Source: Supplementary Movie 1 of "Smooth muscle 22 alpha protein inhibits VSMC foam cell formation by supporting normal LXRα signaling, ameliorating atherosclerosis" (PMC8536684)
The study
The authors work with vascular smooth muscle cells (VSMCs) from wild-type mice and mice lacking SM22α, and ask whether SM22α and the actin cytoskeleton affect where LXRα, a transcription factor involved in cholesterol metabolism, is found in the cell.

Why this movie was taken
It is the wild-type recording of a photobleaching experiment (the paper mentions both FRAP and FLIP); a companion movie shows SM22α knockout cells. The cells express LXRα tagged with GFP (green), so brightness reports the amount of unbleached tagged protein. According to the figure legend, cells were pretreated with LMB (leptomycin B, an inhibitor of nuclear export). Single panel, one fluorescence channel. The bleached region and the moment of bleaching are not marked in the two frames seen. The file has 22 frames; no clock is printed and the frame interval is not stated. Scale bar 10 µm.

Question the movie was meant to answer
In wild-type cells, how does LXRα-GFP fluorescence in the nucleus and the rest of the cell change over time in the photobleaching experiment, and what does this indicate about nuclear import?

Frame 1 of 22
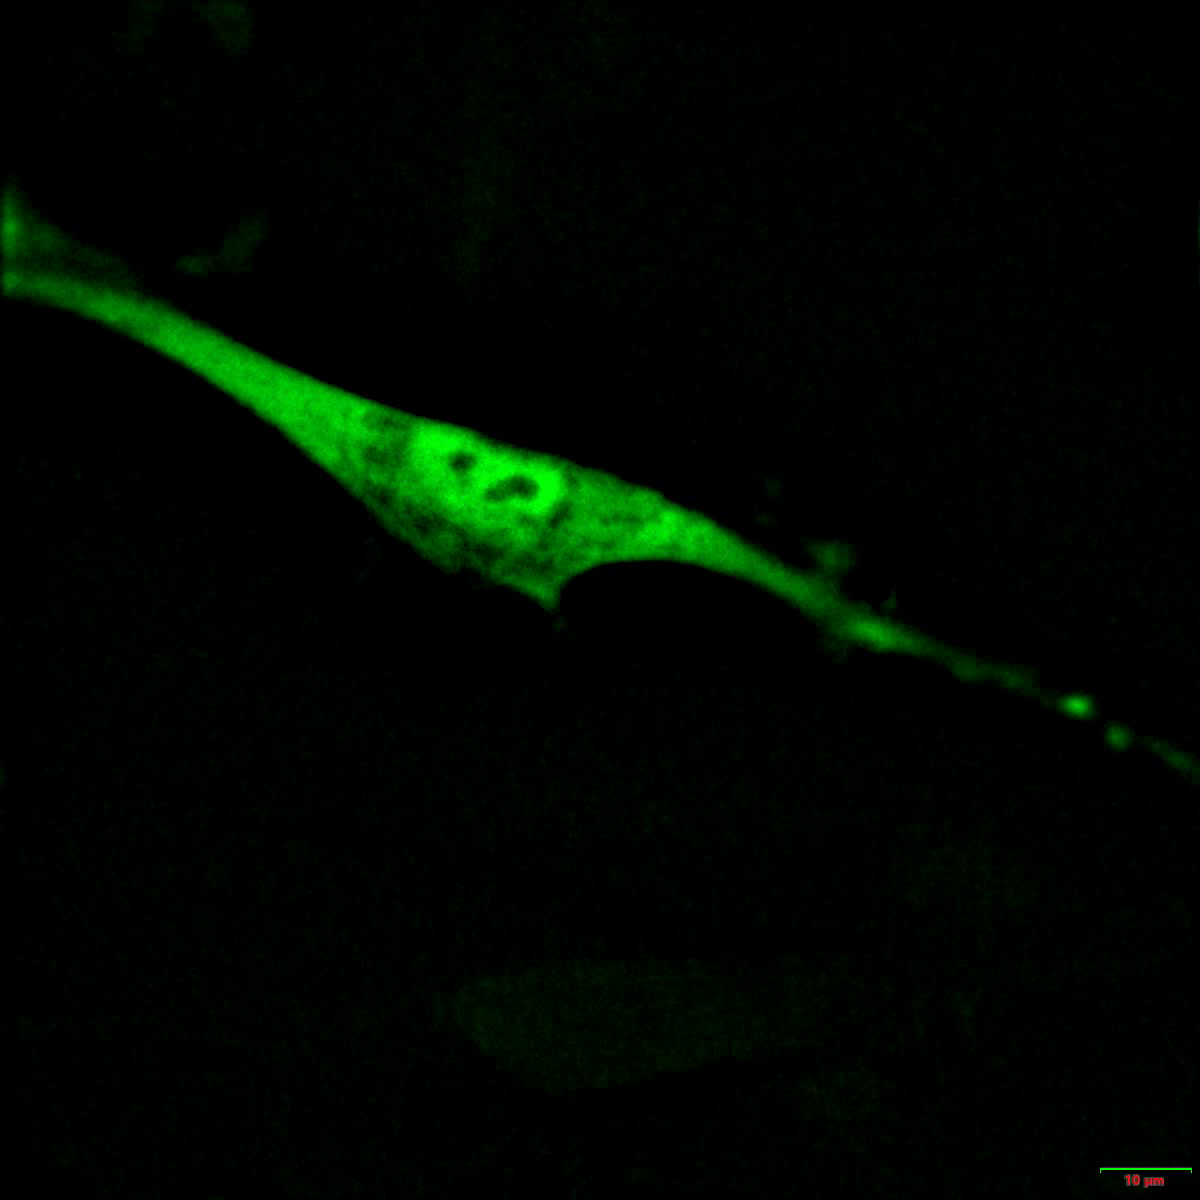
This wild-type vascular smooth muscle cell divides its LXRα-GFP between nucleus and cytoplasm. LXRα is a nuclear receptor that is activated by oxysterols and, with RXR, switches on cholesterol-efflux genes such as ABCA1, so it must enter the nucleus to act. From other work, it carries nuclear localisation signals that importins recognise at the pores, and export returns some of it to the cytoplasm. Leptomycin B blocks the exportin CRM1, so once one pool is bleached, exchange between compartments should mainly report import, apart from any CRM1-independent leak. The authors ask whether SM22α and the actin it binds affect that traffic, perhaps by holding LXRα in the cytoplasm.

The cell appears to be in its pre-bleach state: the nucleus is the brightest compartment, and no region looks selectively emptied. LXRα-GFP fills the nucleoplasm but is largely excluded from two nucleoli, as expected for a factor working on chromatin outside them. A large cytoplasmic pool remains despite the export block, extending along the spindle-shaped cell's processes. It is diffuse rather than visibly filamentous, so actin binding can't be judged here. Darker patches around the nucleus are probably organelles that exclude the protein. A much dimmer cell nearby probably expresses little of it.

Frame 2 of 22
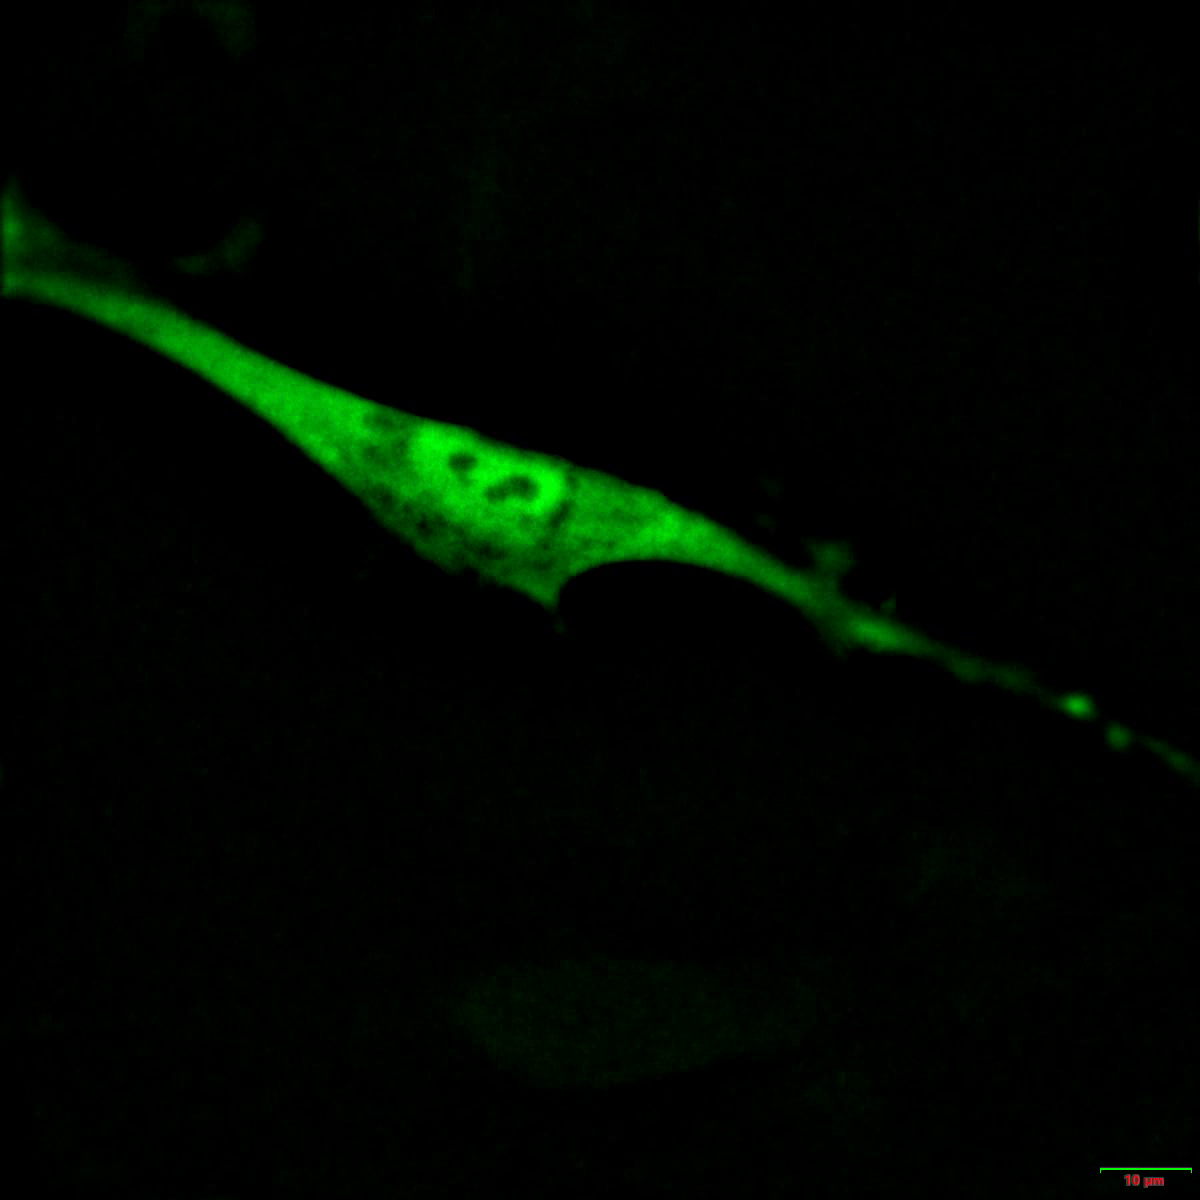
The cell holds its LXRα-GFP distribution essentially steady over this interval. The nucleus remains the brightest compartment, both nucleoli still exclude the protein, and the cytoplasm and processes stay filled, with no region selectively emptied. This still looks like the pre-bleach baseline. If anything the cell is marginally dimmer overall, a difference too small to separate from imaging bleaching or flicker.

Steady brightness doesn't mean the protein is still. Unbleached molecules can swap places without changing the signal, so import and local diffusion remain invisible until one pool is bleached. With CRM1 blocked, continuing net import should slowly enrich the nucleus, but no such gain shows over one frame step. The dark patches beside the nucleus have shifted slightly in shape, probably because the organelles there are moving, though a small focus change could do the same.

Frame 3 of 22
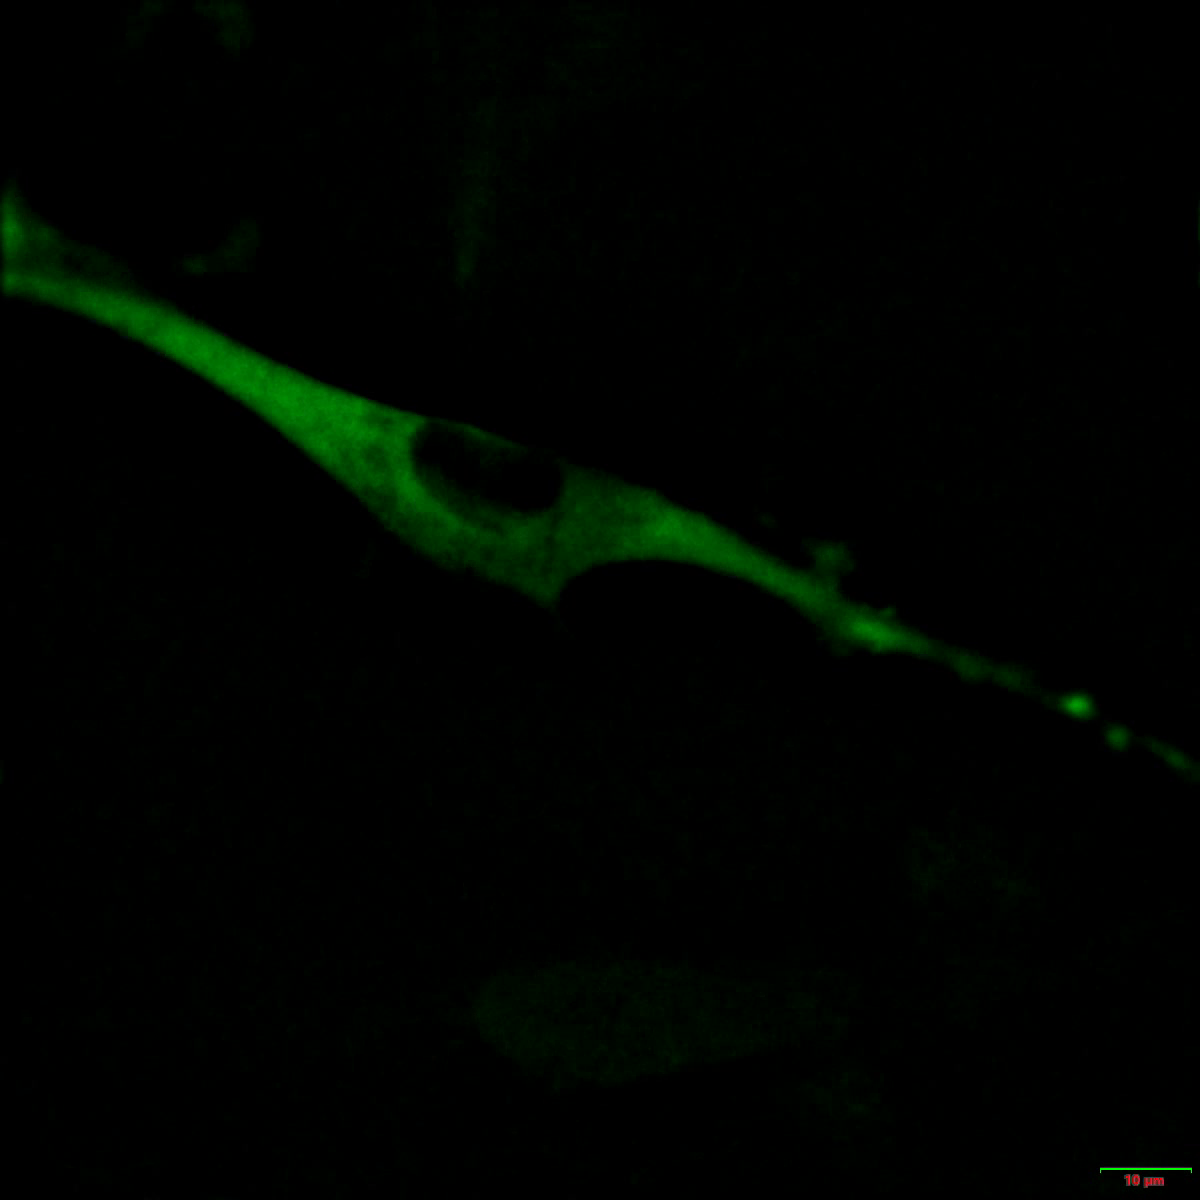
The cell has lost almost all of its fluorescent nuclear LXRα-GFP: the laser has evidently bleached the nucleus, confirming the earlier frames as baseline. The protein has been made dark rather than expelled, since the cytoplasm shows no matching gain. The emptied area follows the nuclear outline and the nucleoli can no longer be told apart, so either the whole nucleus was targeted or nuclear LXRα mixed through the beam. The sharp boundary with the cytoplasm shows that the envelope is not letting the nucleus refill freely.

The cytoplasm loses signal too, in a gradient: nearly two-thirds is gone beside the nucleus toward the thin process, about a third along the base of the opposite process, and only about a tenth at the far ends, where the beads stay bright. The faint neighbour keeps its brightness, so this is not a change of laser or detector. The cell as a whole has lost about half its fluorescence, although the nucleus held only about a fifth. Probably mobile cytoplasmic LXRα passed through the beam above, below or beside the nucleus during bleaching, so at least part of that pool is not firmly tethered. With CRM1 blocked, nuclear recovery from here should mainly report import from this reduced cytoplasmic supply, but none can be judged yet.

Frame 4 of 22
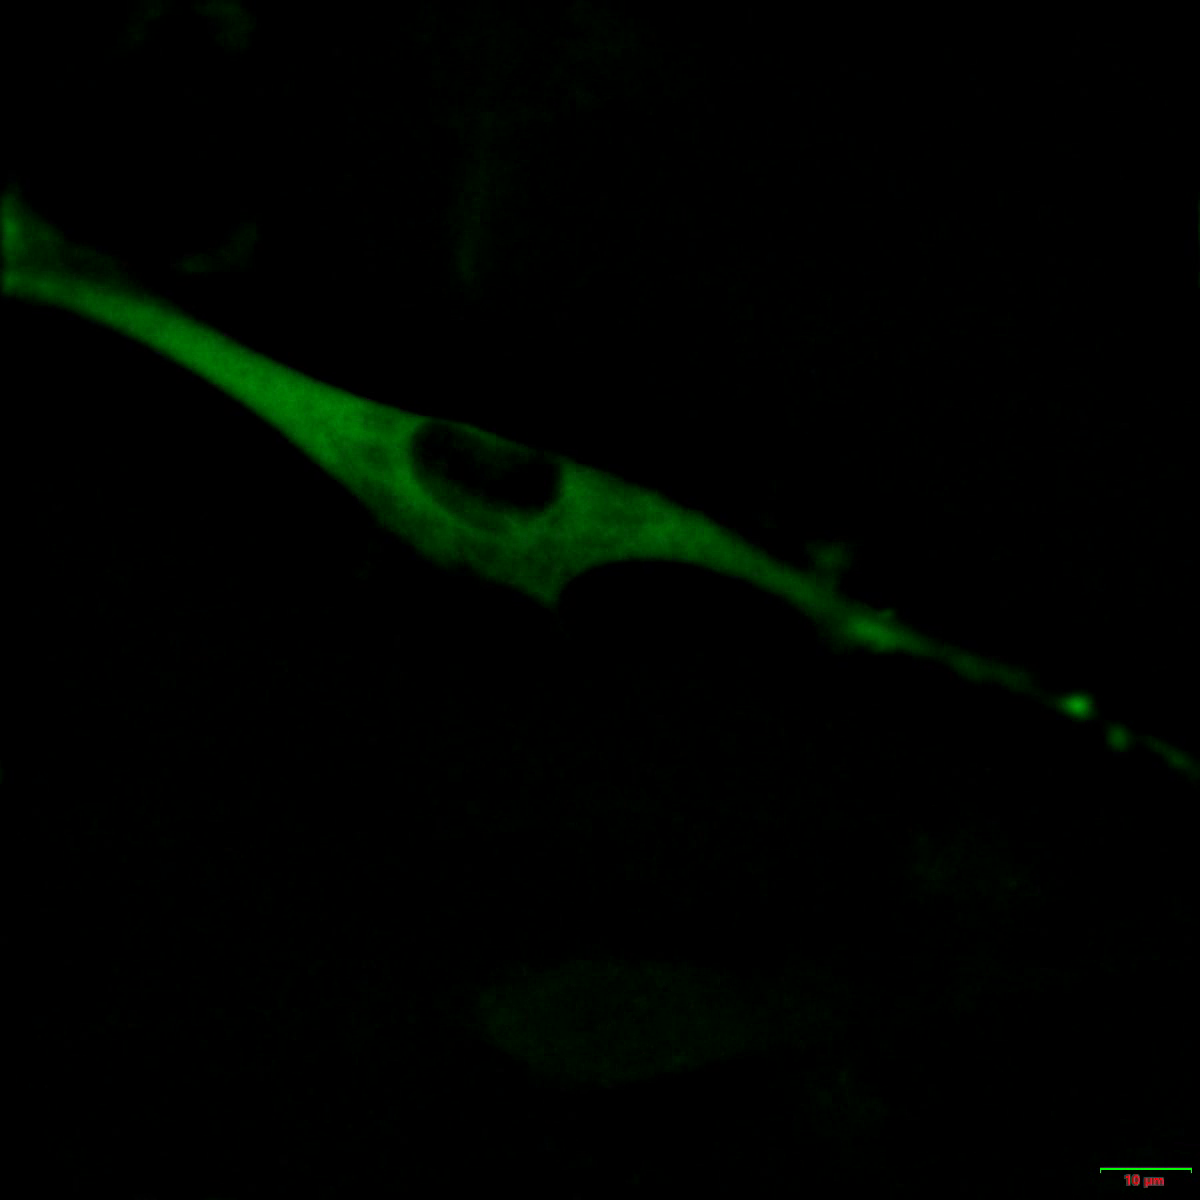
The cytoplasmic LXRα-GFP is evening itself out by diffusion, while the nucleus stays almost as dark as just after the bleach. The cytoplasm on the far-process side of the nucleus, the most depleted part, has brightened, and the brighter stretch at the base of that process has faded. This is what mixing of unbleached molecules with bleached ones would produce, with little change in the total. Much of the cytoplasmic LXRα is therefore mobile over one frame interval, although transient binding to actin or SM22α could slow it without stopping it. The beads on the thin process remain bright, perhaps because narrow necks restrict exchange.

Unbleached LXRα has now returned to the cytoplasm around the nucleus, but the nuclear boundary is still sharp. The nucleoplasm has gained only a trace, from about 8% to 12% of the surrounding cytoplasm. This may be the first import, though out-of-focus light from the brightening cytoplasm could contribute. Delivery through the cytoplasm thus looks faster than entry through the pores, so the slow step is probably nuclear import, or release from a partner that lets LXRα diffuse but not enter.

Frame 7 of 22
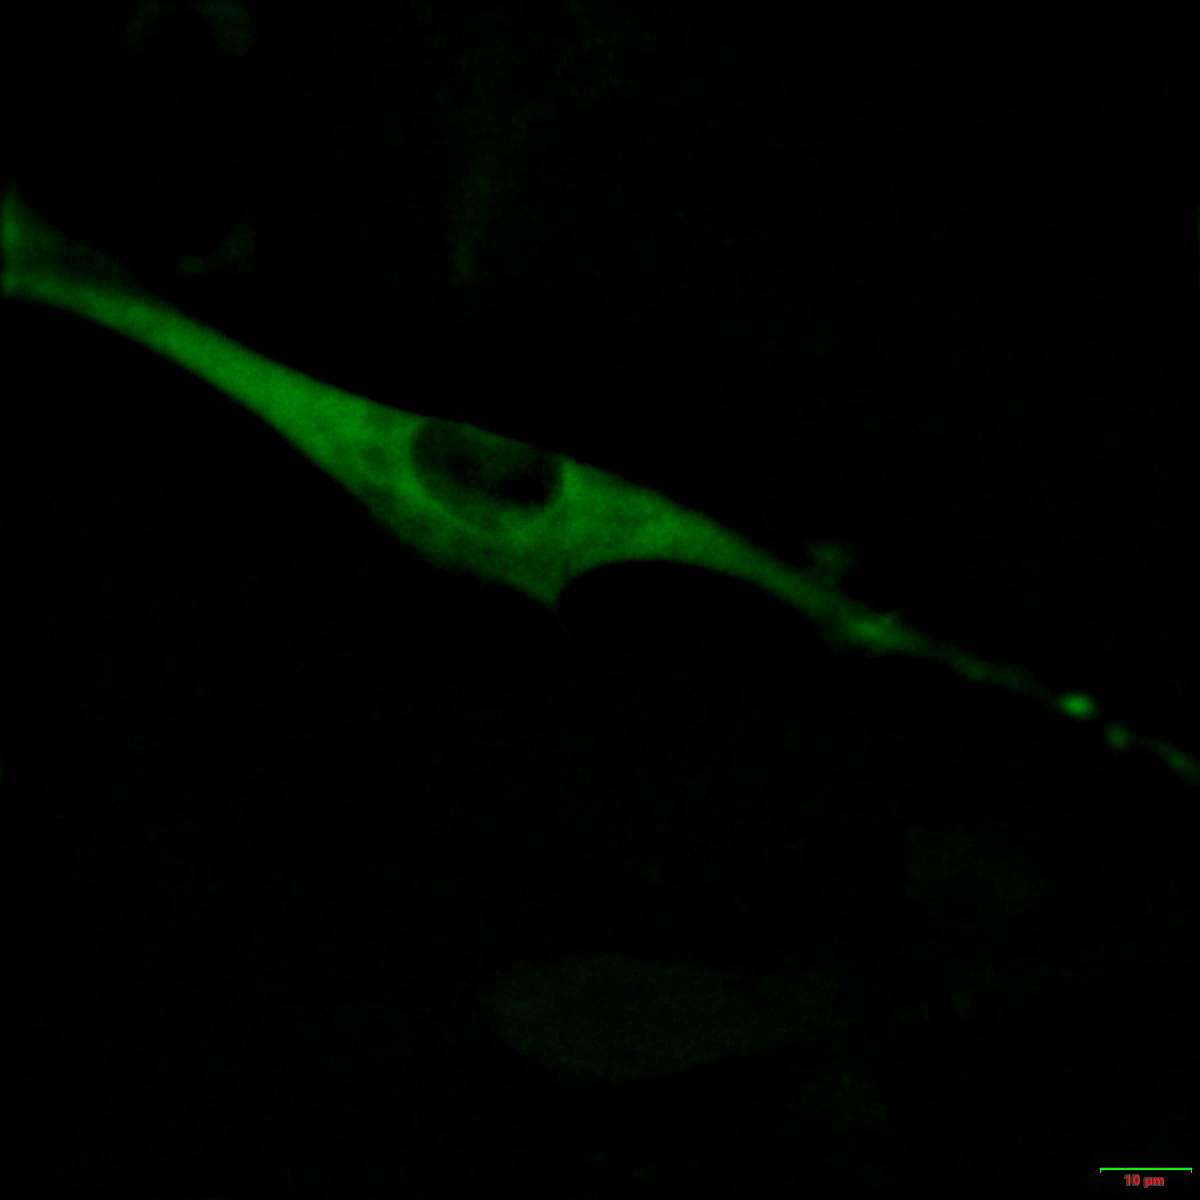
The nucleus is beginning to regain fluorescent LXRα-GFP, so import is now visible, though slow. Over three frame steps the nuclear interior has gone from nearly black to a faint haze, with darker patches reappearing, probably the two nucleoli. This pattern argues for real refilling: haze from cytoplasm above or below the nucleus would not spare nucleoli. Spontaneous recovery of bleached GFP could mimic it, but would be expected mainly soon after the bleach rather than building gradually. At roughly 77 kDa, LXRα-GFP should cross the pores poorly by passive diffusion, so importin-mediated entry is the likelier route.

The cytoplasm on the two sides of the nucleus has become more alike, and it is not losing signal progressively, which fits a single bleach (FRAP) rather than repeated bleaching (FLIP). The nucleus nonetheless remains far dimmer than the cytoplasm beside it, which supports the earlier view that entry or release, not delivery, limits recovery.

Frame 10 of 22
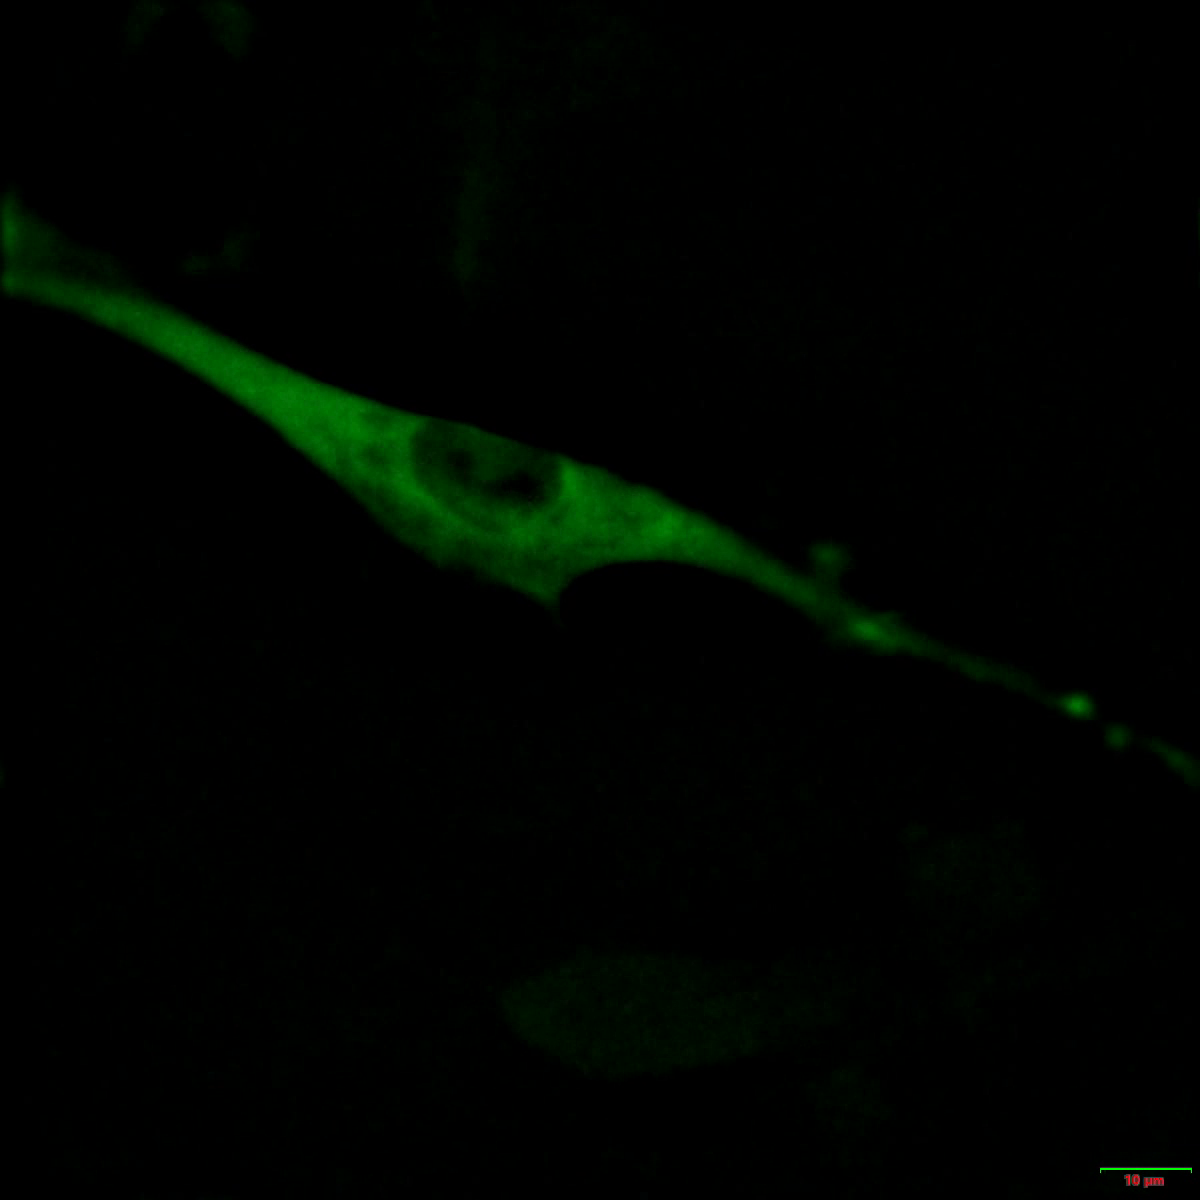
The nucleus keeps importing LXRα-GFP, gaining a little in each frame with no sudden step. The nucleoplasm is now clearly brighter than before, and the two nucleoli stand out as dark bodies in the same places as before the bleach. This strengthens the reading of the earlier patches as nucleoli and of the signal as protein inside the nucleus. A steady rise this long after the bleach also makes spontaneous GFP recovery less likely.

The incoming LXRα does not pile up as a bright rim inside the envelope but fills the nucleoplasm broadly. Once through the pores, it therefore seems to spread faster than it enters, so chromatin binding is probably not holding it at the edge.

The cytoplasm is nearly even on both sides of the nucleus and still clearly brighter than it. Supply is thus not exhausted, and entry, or release from a cytoplasmic partner, remains the slow step. This cell alone can't show whether SM22α or actin is that partner.

